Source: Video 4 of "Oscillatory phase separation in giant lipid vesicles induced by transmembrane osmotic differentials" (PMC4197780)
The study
The authors make giant unilamellar vesicles (GUVs), cell-sized closed lipid membranes filled with sugar solution, place them in a more dilute bath, and film the membrane by fluorescence microscopy. There are no living cells. Water crosses the membrane readily; sugar crosses far more slowly.

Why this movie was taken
Most vesicles in the study were made by electroformation, using an AC electric field. These were made by gentle hydration, without current, to check whether the preparation method affects vesicle behaviour. They are POPC, sphingomyelin and cholesterol (1:1:1), contain 200 mM sucrose, and were diluted in deionized water at 25°C. The membrane dye Rho-DPPE (0.5 mol%, pseudo-coloured blue) prefers the liquid-disordered lipid phase, so brightness reports dye distribution as well as membrane position. The paper calls these complex GUVs, with daughter vesicles. Single panel, wide-field; the clock appears to be min:s, 00:00 to 01:51, and filming started about 2 min after dilution. Scale bar 10 µm.

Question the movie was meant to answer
How do vesicle shape, size and membrane dye distribution behave over time in a dilute bath when the vesicles were made without an electric field?

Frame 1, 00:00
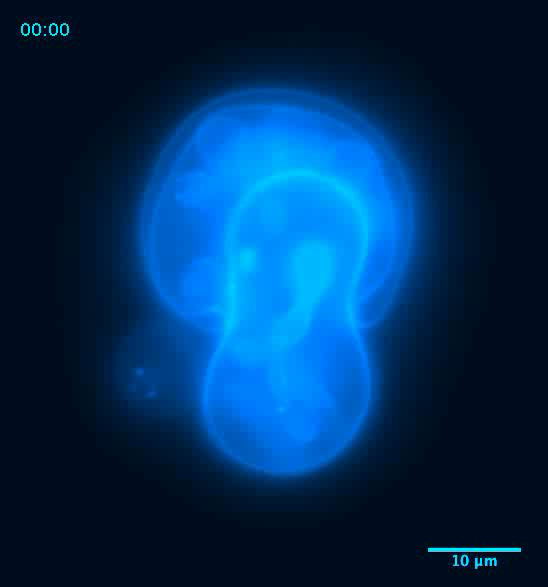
A complex giant vesicle sits in a hypotonic bath, a closed lipid membrane with other membranes nested inside it and no proteins or energy supply to regulate its volume. Water crosses the bilayer quickly while the 200 mM sucrose stays largely trapped, so water should flow in. A bilayer stretches by only a few percent in area, so swelling soon raises tension; in other vesicles this is relieved by transient pores that leak solute and reseal. POPC, sphingomyelin and cholesterol can separate into liquid-ordered and liquid-disordered phases, and Rho-DPPE, favouring the latter, would reveal such domains. The test is whether these responses occur without electroformation.

About 2 min after dilution, the system is already far from a simple sphere. A mother vesicle nearly 30 µm across, bounded by two closely spaced membranes, holds a daughter about 33 µm long whose lower lobe bulges outside. The daughter is pinched to roughly 13 µm where it meets the mother's edge, which suggests it is squeezing out through a large opening in the mother, though a thin mother membrane could still cover the protruding lobe. Rho-DPPE runs continuously along the contours of mother and daughter; the brighter interior patches are probably stacked, out-of-focus membranes. A few bright spots inside the blurred neighbouring vesicle could be domains on a smaller membrane nested there, or lipid particles.

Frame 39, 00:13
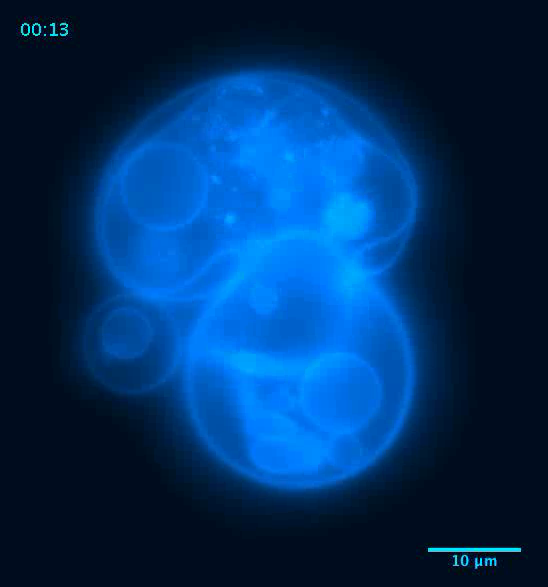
The daughter swells as it is transferred out of the mother, and the movement accelerates. Its inner cap retreats slowly at first, then faster after about 00:08, while its outer lobe widens from roughly 18 to 24 µm and the dumbbell becomes pear-shaped. Contents probably flow toward the larger, less curved lobe, where Laplace pressure is lower, so each bit of expulsion favours more. Line tension closing the mother's rim may also squeeze the waist. The mother's membranes fold inward at that waist, which supports an opening without proving one.

If the daughter is symmetric about its long axis, its volume rises by roughly 40 to 50% and its area by about 15%, so osmotic water entry is probably large and the area gain exceeds elastic stretch. Folds or internal tubes may supply the extra membrane, though rotation or focus could contribute. The mother also broadens, to about 34 µm.

Round vesicles about 9 µm wide appear in both compartments, some perhaps by entering focus. Rho-DPPE stays smooth on the large contours, but small vesicles are already patchy: the one nested inside the neighbouring vesicle is spotted from about 00:02 to 00:10 and smooth by 00:12, and small vesicles in the mother beside the daughter are speckled too. These may be transient phase domains.

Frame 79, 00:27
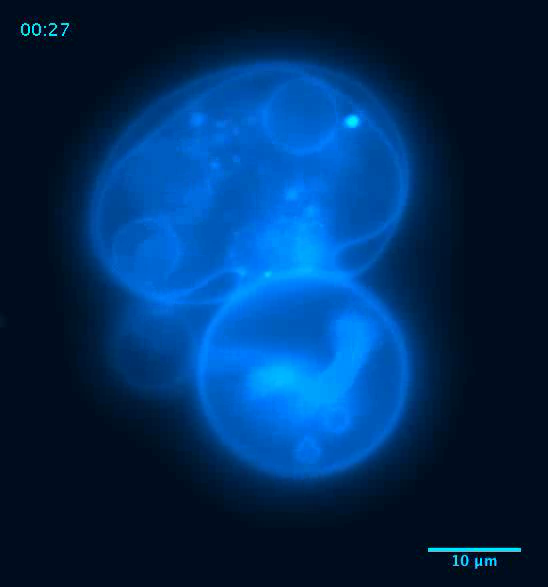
The daughter completes its exit by shrinking abruptly, as expected if the swollen vesicle bursts briefly and reseals. At about 00:16, within roughly 0.7 s, its diameter falls from 24.0 to 22.8 µm, a volume loss near 14%, and its short tail disappears; it then declines more slowly to about 22 µm by 00:24. The mother's width stays at 34 µm and its contour keeps its place, so a focus shift alone is an unlikely explanation. Venting through a transient pore is probable, but no pore is seen. The internal membranes rearrange in the same instant: the 9 µm inner vesicle is lost from view and a folded, S-shaped membrane mass appears, perhaps area gathered in as the rim shrinks.

The mother does not visibly reseal. Its inturned lips remain about 11 µm apart, with the daughter sitting against the gap, perhaps plugging it.

Rho-DPPE becomes patchy on several smaller vesicles. One lodged near the mother's far wall widens from about 7.6 to 8.0 µm while speckles build up on its rim from 00:20; at about 00:24 the speckles vanish and it narrows to near 7.8 µm. A drop this small is close to the resolution, but its timing fits liquid-disordered domains that form as tension rises and remix when it is released. The large membranes remain without clear domains.

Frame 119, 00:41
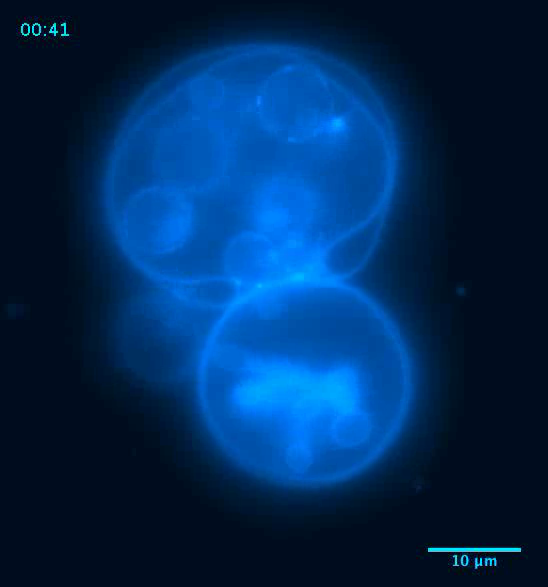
The mother relaxes toward a rounder shape instead of closing or expelling anything more. Its width falls from about 34 to 31 µm while it grows slightly taller, and the daughter stays near 22 µm across against a gap still near 10 µm. The mother's two membranes appear to join in rounded folds at the gap, and the pockets between them grow slightly fuller. If so, this is probably a double-walled cup whose mouth has no exposed lipid edge, which weakens my earlier idea of line tension and explains why it does not reseal.

The far-wall inner vesicle goes through another cycle of patchiness. Its rim is speckled from 00:29 to 00:34 as it grows to about 8.1 µm; the speckles fade at about 00:34 to 00:36 as it falls back to 7.8 µm, then return at 00:41. The repeat about 10 s after the previous loss favours domains over adhering particles, and the small size steps, though near the resolution limit, fit tension building with swelling and being released by a brief leak. Its neighbour is patchy until about 00:38 and then smooth, so each vesicle keeps its own timing. No pore is resolved.

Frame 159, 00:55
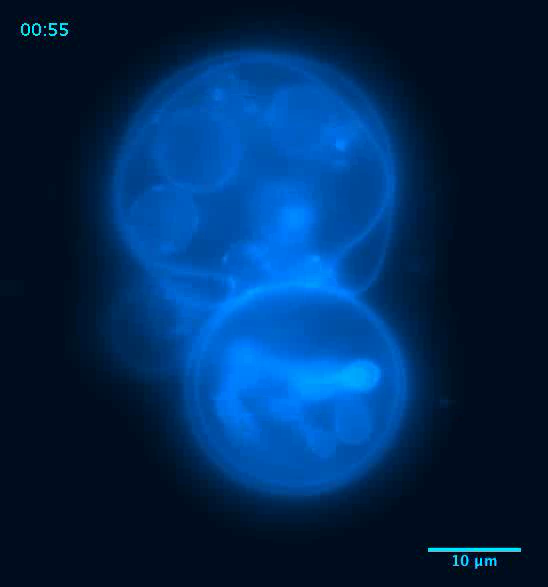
The daughter's rim separates into two walls. From about 00:49 Rho-DPPE gathers in small patches along it, the first sign of domains on a large membrane here; at 00:53 the patches fade and two contours part by slightly under 1 µm on the side away from the mother. The outer wall widens from about 22.3 to 23.5 µm while the inner stays near 22 µm, so fluid is probably collecting between them, from the bath or through a leak in the inner wall too small to register as shrinkage. The daughter's internal membrane mass spreads from a compact clump into branching arms, one ending by 00:48 in a bulb about 3 µm wide. This could be lipid reserve, but uptake into the rim is not shown.

The mother behaves increasingly like a double-walled cup: the pocket beside the gap, away from the neighbouring vesicle, lengthens from about 8 to 11 µm, the opposite pocket also looks fuller, and the mother narrows to about 30 µm with its mouth still open.

In the far-wall vesicle the speckles seen through 00:43 are gone by 00:45, and its diameter falls from about 7.9 to 7.4 µm at the same moment, its third such loss at roughly 10 s intervals. The vesicle beside the gap is smooth at 00:41, speckled at 00:48, smoother at 00:50 and speckled again at 00:55. Independent domain cycles linked to swelling and leakage are the likely reading, with pores still unseen.

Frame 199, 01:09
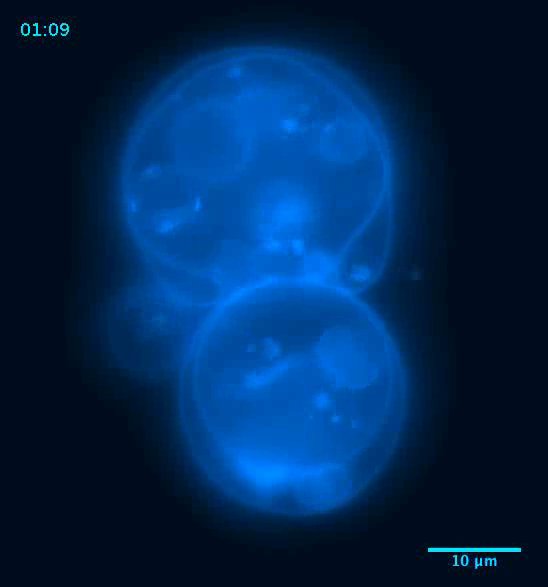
The daughter's inner compartment loses volume abruptly, probably by bursting into the space between its walls. Between 01:00 and 01:02 its diameter falls from about 22 to near 20.8 µm, a volume loss of roughly 15%, while the outer wall widens from about 23.5 to 24.5 µm. The branching membrane mass largely disappears from the lumen in the same two seconds, and by 01:04 bright membrane lies at the pole away from the mother, where the two walls are now several micrometres apart. A rupture that pushes fluid and membrane into the inter-wall space would explain all of this. No pore is visible, and the whole daughter and mother shift briefly at 01:01 to 01:03, so rotation may account for part of the rearrangement.

Afterward the inner compartment swells slowly again, reaching about 21.3 µm by 01:09, while the outer contour lengthens to about 25 µm. A narrow vesicle inside the daughter, about 3 by 7 µm, becomes a 6.5 µm disc by 01:09. It could be a flattened sac inflating or turning face-on.

In the mother's far-wall vesicle, fine Rho-DPPE speckles at 01:04 become fewer, larger patches by 01:09, as expected if domains merge. The mother narrows slightly to about 29 µm, and its mouth shows no sign of resealing.

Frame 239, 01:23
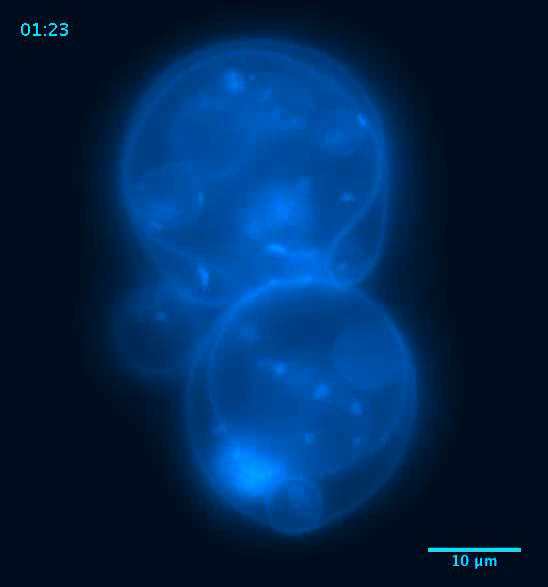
The daughter's inner compartment completes a swell-and-release cycle, and its domains follow it. It swells steadily from about 21.3 to 21.8 µm by 01:15, and Rho-DPPE spots appear along its contour at 01:12 to 01:15, late in the swelling. Then, within one frame (about 0.35 s), the spots vanish and the diameter falls to 21.2 µm, reaching about 20.9 µm by 01:18; the mother does not change size at that moment. This is the pattern expected when rising tension drives phase separation and a brief pore releases it, as described for other vesicles in hypotonic baths (PMC10859933). The pore itself is not seen. By 01:23 the compartment is swelling again.

The outer wall lengthens from about 25 to 27 µm, and the gap at the pole away from the mother widens. Solution vented by the inner compartment probably adds to it, along with osmotic water. The bright membrane there gathers into a compact clump beside a round vesicle about 6 µm wide, which presses against the outer wall and makes a blunt tip, probably because the enclosed sphere locally supports the membrane.

Within the daughter, several spots coarsen to about three patches by 01:16 and outlast the loss from the rim, so they probably lie on another nested membrane. By 01:23 they are smaller and more numerous. The mother's mouth remains open.

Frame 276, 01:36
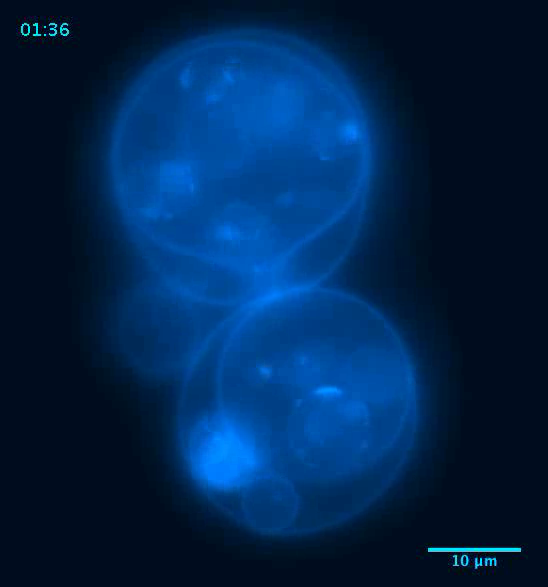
The daughter's inner compartment bursts again, with the clearest size drop so far. Rho-DPPE spots line its contour from about 01:26 to 01:30 while it holds near 21.6 µm. At 01:31 its diameter falls to 20.9 µm within one frame, then to 20.4 µm by 01:33, a volume loss of about 16%, and the spots vanish in the same second. Tension release through a transient pore, with the lipids remixing as tension falls, is the likely cause, although the pore is unresolved. By 01:36 it is swelling again. The 6 µm vesicle between the walls is patchy at about 01:26 to 01:28 and smooth a few seconds later, out of step with it. A bright cap remains on an 8.5 µm vesicle inside, perhaps a larger domain or membrane contact.

The mother's mouth narrows after nearly a minute and a half of staying open. Between 01:27 and 01:34 the rounded fold beside the gap straightens and the inter-wall pockets extend toward each other, shrinking the opening from about 11 µm to only a few. Swelling pockets could crowd the mouth, or its rim could be relaxing into a narrow neck now that the daughter has left. Rotation could also produce this view, and fusion is not shown.

The daughter's outer wall, about 26 µm wide, begins to lose its blunt tip as the small vesicle slides sideways.

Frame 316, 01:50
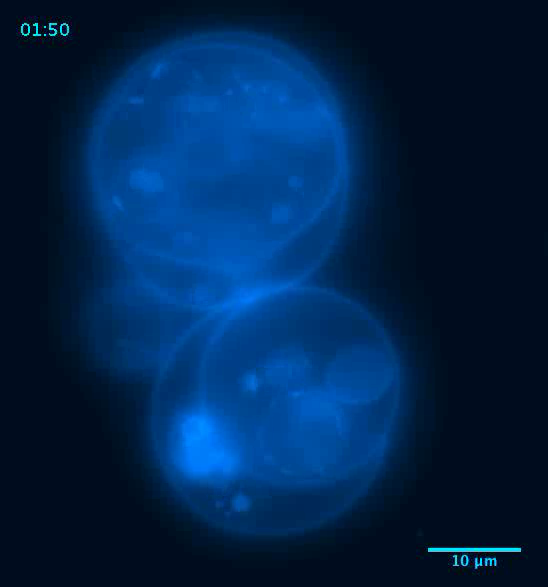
The daughter's inner compartment goes through another swell-and-release cycle. It grows from about 20.8 to 21.5 µm, Rho-DPPE spots return on its contour at about 01:41 and stud it at 01:43, and between 01:44 and 01:45 the spots vanish as the diameter steps down to about 21.1 µm. This drop is small, near 5% of the volume, but it falls at the same point in the cycle as those at 01:15 and 01:31, so the inner vesicle releases tension every 14 to 15 s. No pore is resolved. It is growing again by 01:50.

The bright cap on the vesicle inside fades between 01:38 and 01:41, leaving a smooth surface until faint spots reappear at 01:50, which suggests a transient domain more than a fixed contact. The small vesicle between the walls becomes patchy at 01:38 to 01:41, then its rim disappears, leaving bright spots including a 2 µm one by 01:50. These could be domains on a defocused vesicle or remnants of a collapse.

The daughter's outer wall widens slightly, to about 27 µm, as expected if vented solution and water keep entering the inter-wall space; the mother stays near 28 µm, its mouth still narrow. Repeated swelling, release and dye redistribution therefore occur without electroformation.

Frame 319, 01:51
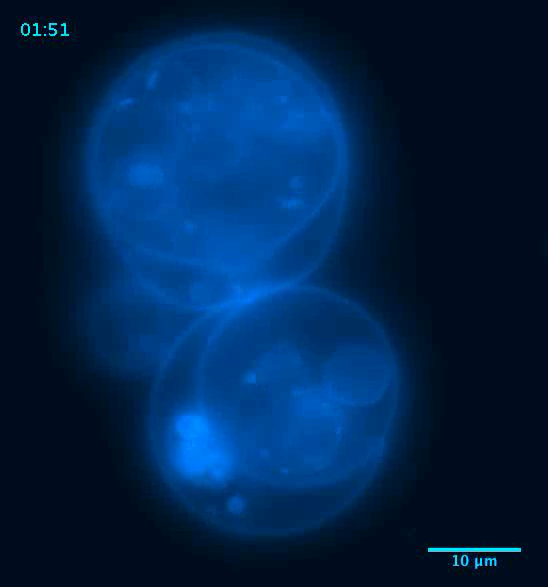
Both large vesicles hold their size over this last second, the mother near 28 µm and the daughter's outer wall near 27 µm, and the mother's mouth stays narrow. The daughter's inner compartment, at about 21.5 µm, has regained most of the size it lost at 01:44, and its contour is still smooth. The steadiness of the large outlines over so short an interval does not mean the vesicles have reached equilibrium.

Rho-DPPE still marks a few faint spots on the larger vesicle inside the daughter, consistent with the demixing that reappeared at 01:50, but they neither clearly merge nor vanish. Between the daughter's walls, the 2 µm body stays compact and round while the fainter specks beside it fade. This slightly favours a small vesicle or membrane remnant over a domain on a defocused vesicle.

Overall, gently hydrated vesicles show expulsion, reshaping and repeated cycles in which a membrane swells, becomes patchy, then shrinks and turns smooth together, so none of these requires an electric field. The size drops make swell-and-burst cycling the likely cause, but the pores themselves were not resolved.

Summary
These vesicles are passive: water probably enters toward trapped sucrose, and membranes that stretch only a few percent must reshape, draw on spare lipid or leak. A daughter vesicle leaves its mother through an opening between 00:00 and 00:16, swelling as it goes, then shrinks abruptly from 24.0 to 22.8 µm, probably by brief rupture. The mother rounds up, narrowing from about 34 to 28 µm after 00:27; it is probably a double-walled cup, and its mouth narrows only at 01:27 to 01:34. The daughter's rim parts into two walls at 00:53, and at 01:00 to 01:02 its inner compartment shrinks while the outer wall widens, probably by venting between the walls. The inner compartment then cycles: it swells, Rho-DPPE spots appear along it, and at 01:15, 01:31 and 01:44 the spots vanish as it shrinks by 2 to 6% in diameter. An 8 µm vesicle at the mother's far wall does the same at about 10 s intervals from 00:24 to 00:44, with size steps near the resolution limit.

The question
Without an electric field, shape, size and dye distribution all change, and size and dye change together. The inner compartment falls from 21.8 to about 21 µm at 01:15 to 01:18, from 21.6 to 20.4 µm at 01:31 to 01:33, and from 21.5 to 21.1 µm at 01:44, losing its spots each time while the mother holds its size. Swelling with late demixing, then sudden shrinkage with remixing, is what swell-burst cycling predicts, and another movie of this study shows the same pairing in a simple glycerol-filled vesicle. The behaviour therefore does not require electroformation. Pores are inferred from size, not seen. One complex vesicle, with no electroformed or equal-osmolarity control here, cannot show that preparation has no effect.

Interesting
1. The inner compartment repeats every 14 to 15 s but the 8 µm vesicle about every 10 s, although they share one bath. Smaller vesicles have more surface per volume and should swell to rupture sooner, and nested ones may sense different surroundings. Fairly sure of the timing, unsure of the cause. Test: plot period against diameter for many vesicles, with encapsulated dye to catch each leak.

2. The daughter's outer contour gains roughly half in area between 00:27 and 01:51, if spherical, far beyond elastic stretch, while its inner wall stays at 20 to 22 µm. Vented solution probably fills the space between, and the internal membrane mass may supply lipid. Moderately sure of growth, unsure of source. Test: confocal stacks, with a lipid dye bleached in the rim to watch for resupply.

3. The mother's mouth stays open for about 90 s. A folded rim joining two walls would avoid the edge cost that closes ordinary pores. Fairly sure it persists, moderately sure of the cup. Test: three-dimensional imaging, and an external soluble dye, which should enter the lumen but not the inter-wall space.

